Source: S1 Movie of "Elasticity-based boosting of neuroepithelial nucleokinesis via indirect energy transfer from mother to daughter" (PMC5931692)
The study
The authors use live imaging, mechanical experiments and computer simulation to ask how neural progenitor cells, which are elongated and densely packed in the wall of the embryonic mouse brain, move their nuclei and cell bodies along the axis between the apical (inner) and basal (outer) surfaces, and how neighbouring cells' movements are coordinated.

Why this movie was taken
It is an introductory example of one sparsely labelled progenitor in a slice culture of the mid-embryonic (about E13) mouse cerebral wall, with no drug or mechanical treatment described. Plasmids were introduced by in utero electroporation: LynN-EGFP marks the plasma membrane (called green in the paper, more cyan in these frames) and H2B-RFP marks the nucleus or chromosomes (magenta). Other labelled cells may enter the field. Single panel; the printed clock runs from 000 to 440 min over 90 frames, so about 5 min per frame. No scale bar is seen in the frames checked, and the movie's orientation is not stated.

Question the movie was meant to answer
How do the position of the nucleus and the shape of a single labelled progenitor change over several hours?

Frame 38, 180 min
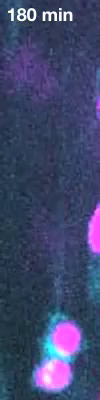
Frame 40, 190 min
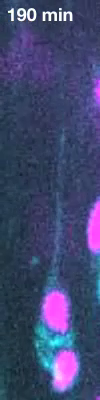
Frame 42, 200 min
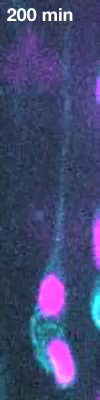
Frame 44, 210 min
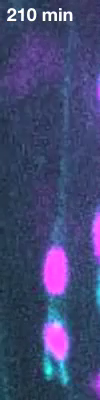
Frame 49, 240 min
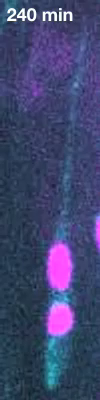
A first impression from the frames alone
Each daughter makes a fast basal run of limited range soon after birth, then stalls. Seen: the leader's nucleus moves basally by roughly one mother-nuclear length between about 180 and 210 min and then makes almost no net progress until about 300 min. The sister leaves later, covers a broadly similar distance and stalls by about 260 min. Known: basal movement in G1 is often described as partly passive and driven by crowding. Inference: two runs of similar range, starting at different times but both from the site of rounding, suggest a limited local store of push. Neighbours squeezed by the mother's arrival and mitotic rounding could recoil elastically and eject the daughters, so the mother's work would be passed to her daughters. Slower later movement would then need another drive. A brief G1 motor programme in each daughter could look the same.

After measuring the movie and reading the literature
Newborn brain-progenitor nuclei move off fast, then pause
In the one dividing mouse brain progenitor filmed here, both daughter nuclei moved quickly away from the inner surface for about half an hour and then paused, a pattern the paper itself reports and explains partly by recoil of squeezed neighbours.

What cannot be tested comes first: this movie follows one clone without labelled neighbours, so it cannot show why the nuclei move.

What is seen is clear. Both daughters, 2 of 2, leave the division site quickly and then stall. The leader moves 84 px between about 180 and 215 min, a little over the mother's nuclear length, then gains 3 px in 80 min before restarting more slowly. The sister runs mainly between about 200 and 240 min and gains 4 px in the next 55 min. Four thresholds give nearly the same answer, and correcting for the cell's apical foot leaves 76 and 53 px. Jitter is under 3 px.

Several measurements cut against a neat story. The leader goes further and twice as fast as its sister, so these are not equal shots from one store. The sister makes another quick step hours later, about 20 µm from the surface. In S6, only the follower runs and stalls, near 9-10 µm; the leader climbs at an even pace until the imaged volume clips it. S17 shows both daughters leaving but ends at 40 min. S18 shows departure in the control pair and none in the ablated pair.

The source paper already holds the finding. It describes mostly biphasic basal movement in early and late daughters, plots a staggered pair in Fig 5F and shows individual tracks in S3D. Its simulation in S4E even contains a plateau and later restart. Its central claim is the reader's inference: neighbours squeezed by the mother recoil and push the daughters.

The authors' evidence, from other cells, is decent. Ablating the surroundings held all 5 pairs in place, and compression hastened departure. Tissue around an ablated mitotic cell moves inward. Contact with arriving cell bodies made no difference. But blebbistatin affects every cell and slows both phases, a daughter-only motor block was not found, and the authors say they cannot rank recoil against intrinsic motors. My inference is that recoil helps start the movement, while its full range needs something more, since the leader stops well beyond the proposed 10 µm elastic zone.

The nearest independent report opened, in zebrafish retina, also describes abrupt basal motion after birth and little bias afterwards.

Verdict: observation confirmed in this clone (2 of 2 daughters), not universal (1 of 2 in S6); mechanism partly supported; already in the source paper.

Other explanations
1. Cell-intrinsic G1 motors (actomyosin, kinesin). For: leader's range exceeds the elastic zone; S6's leader rises steadily; late step; blebbistatin slows both phases. Against: ablating only surroundings blocks departure (5 of 5). Contributor 0.65; sole cause 0.15.
2. Basal-process inheritance explains the difference between sisters. For: the upper daughter carries the visible fibre here (1 clone); the source and PMC4309187 report that the inheriting daughter leads. It does not explain the stall. 0.7 for the asymmetry.
3. Direct collision with arriving somata drives the first run. Against: departure time is alike with (n=36) and without (n=54) contact, p=0.31 (Fig 2E). 0.1. The paper's model uses collisions for later movement.
4. Crowding above causes the stall. Untestable here (neighbours unlabelled). 0.4 as contributor.
5. Drift, focus or oblique anaphase. Drift: at most about 10 of 84 px. Anaphase explains part of the frame 36 jump only. 0.03.

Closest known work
NEAREST: PMC5931692, the source (opened): same two-phase movement of both sisters, same recoil idea, and most of the proposed tests. Left over: only this clone's numbers, its 80-min pause and restart (S4E simulates a similar plateau and restart), and one late step.
PMC7538155 (opened, passages): zebrafish retina; abrupt basal motion within minutes of birth, then speeds nearly equal in both directions; cites Shinoda 2018, Leung 2011, Barrasso 2018. Same pattern; other tissue; favours a crowding gradient.
PMC4309187 (opened, passages): review; sisters leave in sequence, basal-process daughter quicker. Elastic transfer not in the passages read.
PMC5122735 (opened, passages): mouse/ferret apical stiffness; considers autonomous and passive basal movement.
PMC2791877 (search abstract only): stochastic IKNM in zebrafish retina.

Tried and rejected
Tissue drift (foot-corrected runs remain 76 and 53 px). Threshold dependence (four settings agree). Equal ranges for the sisters (rejected). Claim that S6 fully repeats the pattern (rejected: its leader does not slow early). S6's touching nuclei were separated with a two-component mixture, so heights while merged are approximate. Frame 8 is a merged-blob outlier, before division. No other movie could test a stall in a second fully tracked leader.

